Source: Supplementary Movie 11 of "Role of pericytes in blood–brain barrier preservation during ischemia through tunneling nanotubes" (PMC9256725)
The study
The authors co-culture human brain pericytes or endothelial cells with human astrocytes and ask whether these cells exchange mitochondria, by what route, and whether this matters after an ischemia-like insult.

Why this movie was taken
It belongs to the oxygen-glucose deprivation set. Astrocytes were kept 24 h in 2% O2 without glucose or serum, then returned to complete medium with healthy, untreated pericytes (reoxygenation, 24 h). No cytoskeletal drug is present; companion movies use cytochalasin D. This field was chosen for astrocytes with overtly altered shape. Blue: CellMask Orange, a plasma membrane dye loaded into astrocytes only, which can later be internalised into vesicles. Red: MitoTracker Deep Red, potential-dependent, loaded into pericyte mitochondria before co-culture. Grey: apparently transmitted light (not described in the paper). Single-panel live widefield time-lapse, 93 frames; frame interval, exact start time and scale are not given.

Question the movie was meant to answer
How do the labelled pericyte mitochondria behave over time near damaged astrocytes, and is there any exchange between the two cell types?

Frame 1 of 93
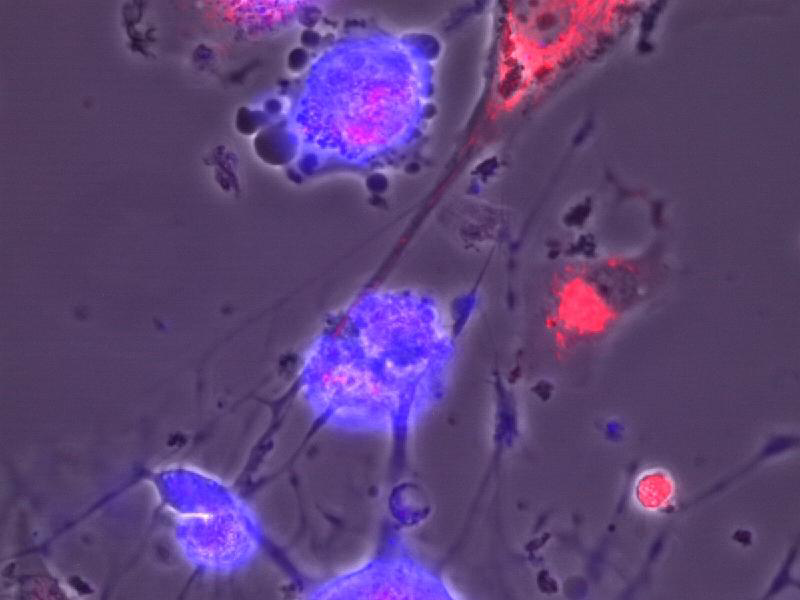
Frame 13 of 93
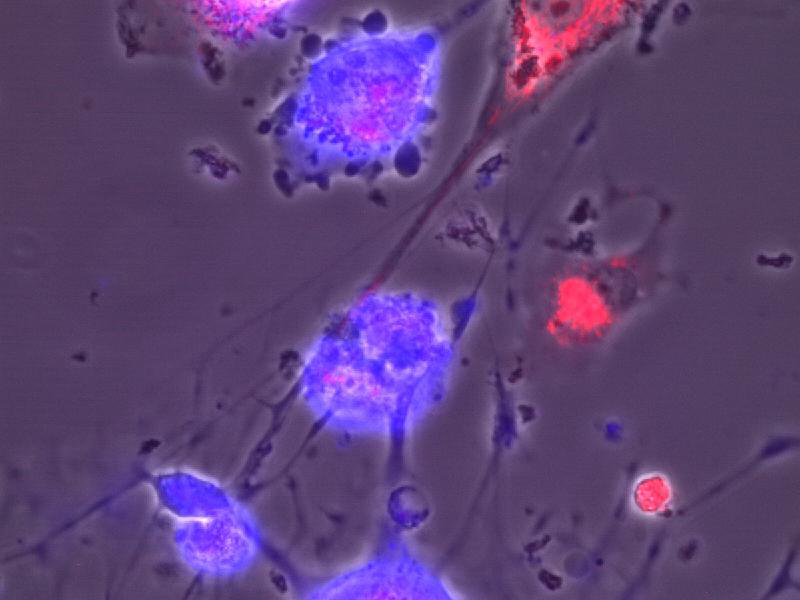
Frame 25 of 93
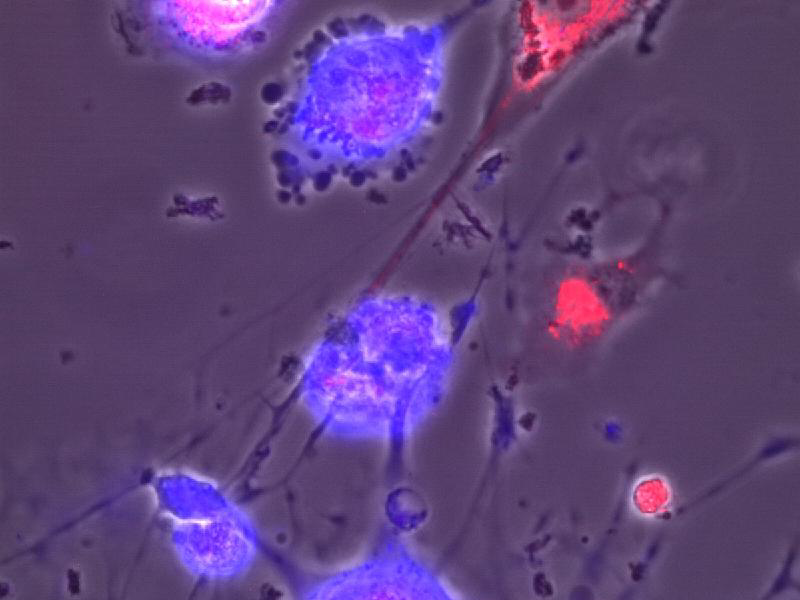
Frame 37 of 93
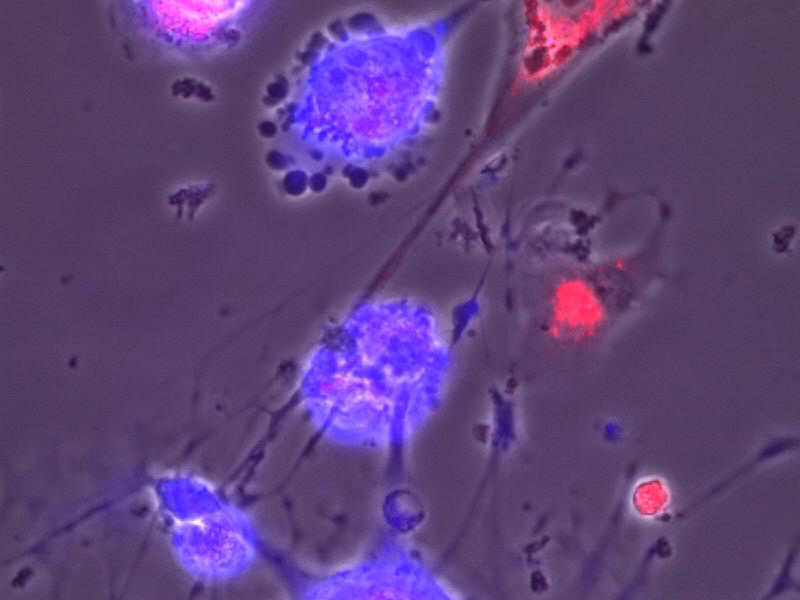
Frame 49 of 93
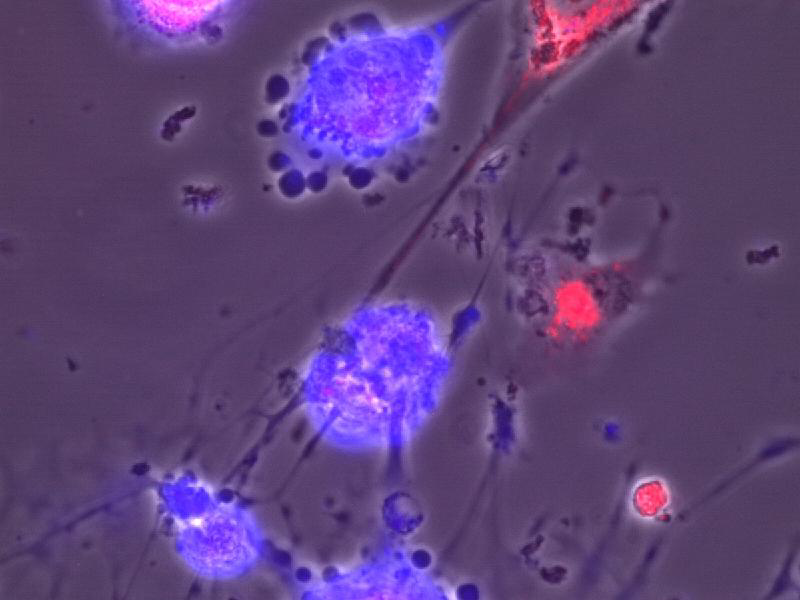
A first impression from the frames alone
The blebbing astrocyte gains a thick tapered arm as its blebbing stalls. Seen: the cell is nearly round at first, with only a thin strand on this side. A smooth, strongly CellMask-labelled swelling stands out there by frames 11-14. By about 32-45 it has become a broad tapered arm running out of view, and it stays to the end. Its growth overlaps the slowing and stall of bleb cycling near frame 34. The notes do not describe it. Inference: membrane and cytoplasm may move into a pre-existing process, relieving the pressure that drives blebs, or an unseen neighbour may pull the cell out. It could mean a shift from blebbing to polarised extension instead of simple decline.

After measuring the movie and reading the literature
Blebbing astrocyte shifts along an existing arm
In one injured astrocyte, as bubbling at the surface died down, the cell body shifted along a thin arm that was already there and the base of that arm filled with membrane dye; what drove this was not tested.

This rests on one cell in one movie. No actin, myosin or tension signal exists, the far end of the arm is out of view, and five companion movies contain no comparable cell. Cause is therefore untested.

An astrocyte damaged by oxygen-glucose deprivation is blebbing vigorously when the movie opens. The first reader saw it gain a thick tapered arm as blebbing stalled. The pixels support a narrower account.

The arm is already there. A thin, weakly labelled process links the upper-right corner of the cell to the top edge from frame 1, first partly hidden by a bleb. To frame 50 only its root changes: CellMask rises about 5- to 12-fold at R=95-115, and the dark band widens from about 8-10 to 14-16 px at R=105-115. Further out the gain is small or absent. Half-rise comes at frame 12 near the body and frame 31 some 30 px away. The swelling of frames 12-14 is a round bleb-like body at the root.

Bleb motion has halved by frame 9 and is 90% down by frame 25. Beyond the root, arm filling comes later, so it is a poor trigger for the decline. At the root itself, onset (frame 7) overlaps, and order cannot be settled from one cell.

The whole body also moves. Texture in two channels shifts about 9 px towards the arm by frame 31, overlapping the bleb decline, rests until frame 76, then moves about 11 px more the same way, dragging or leaving frozen blebs behind. That second shift follows no bleb cycling, which weakens any tight link between movement and bleb decline. Stage drift and defocus are unlikely up to frame 53-55. Following the cell does not abolish the gain at the root. Another astrocyte becomes more active while this one is quiet, so light exposure did not silence the whole field.

The reading I favour, at about 55%, is a tethered cell re-spreading, or being drawn, along a surviving process as blebbing runs down. Energy failure with passive filling or release of rear adhesions is a serious rival at about a third, because the blebs freeze rather than resorb.

The paper does not mention the event, though Fig. 5A2 incidentally includes the cell. The nearest known result is blebbing giving way to spreading in fibroblasts; blebs as membrane stores and recovery of blebbing neuronal cells are also known. What remains is one unreplicated example in an injured astrocyte.

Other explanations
(a) Coincidental run-down of blebbing (energy loss, late injury) with passive flow into the process or release of rear adhesions, about 33%. For: blebs freeze and persist to the end; n=1. Against: two body shifts along the same axis, though both could be passive recoil. (b) Geometry alone, the body sliding over a static process, about 9%. For: about 9 px shift. Against: gain at R=105-115 persists in the cell-following frame, although the centroid itself is a smoothed mask measure. (c) Focus change, drift or field-wide light damage as the whole cause, about 3%. Against: sharpness and static debris to frame 53-55, and a bottom-edge astrocyte whose motion index rises from 1.5-2.2 (to frame 42) to 4.2-5.7 (frames 49-78) while this cell is quiet. (d) Switch to active polarised extension: not supported, since no new arm or distal widening is seen to frame 50; tip out of view, so not excluded. (e) Pull by the neighbouring pericyte: its border moves away up-right, but no join with the arm is visible; untested.

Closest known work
Nearest opened: PMC2581916. Spreading fibroblasts change sharply from periodic blebbing to continuous protrusion with little overlap. Same: blebbing ends as spreading-type behaviour appears. Differs: isotropic spreading of healthy plated cells. Left as new: one description of an injured astrocyte whose body shifts along an existing arm, and whose arm root fills, while blebbing declines. Also opened: PMC4807848, excess surface stored in bleb-like protrusions of rounded cells, a model with no arm; PMC10329692, ethanol-stressed neuronal cells recover from blebbing to neurite-bearing cells, but passages read do not time bleb arrest against filling of an arm; PMC10778383, blebbing stops on drug washout or as vimentin spreads. Search hits not opened: PMC4328143, PMC4522647 (stable and leader blebs), PMC6170572 (anastasis review). No paper on this in OGD astrocytes appeared in 8 searches, which match only titles and abstracts.

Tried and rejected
Whole-field registration was confounded by moving cells; static debris and body texture were used. Raw blue display saturates, so blue minus green was used. Tracking the far edge gave an incoherent path and was dropped. The bleb-zone rise at frames 81-91 was not read as renewed blebbing, because it coincides with body translation; this was judged by eye. A check returned nothing and was rerun as a check. Mitochondria in the arm: red minus green rises only from about 22 to 26, so nothing is claimed. Not run: arm filling in the other astrocytes of the field, a numerical off-arm sector control (the polar kymographs in a check show the gain confined to the arm angle by eye), and an uncertainty on the timing.

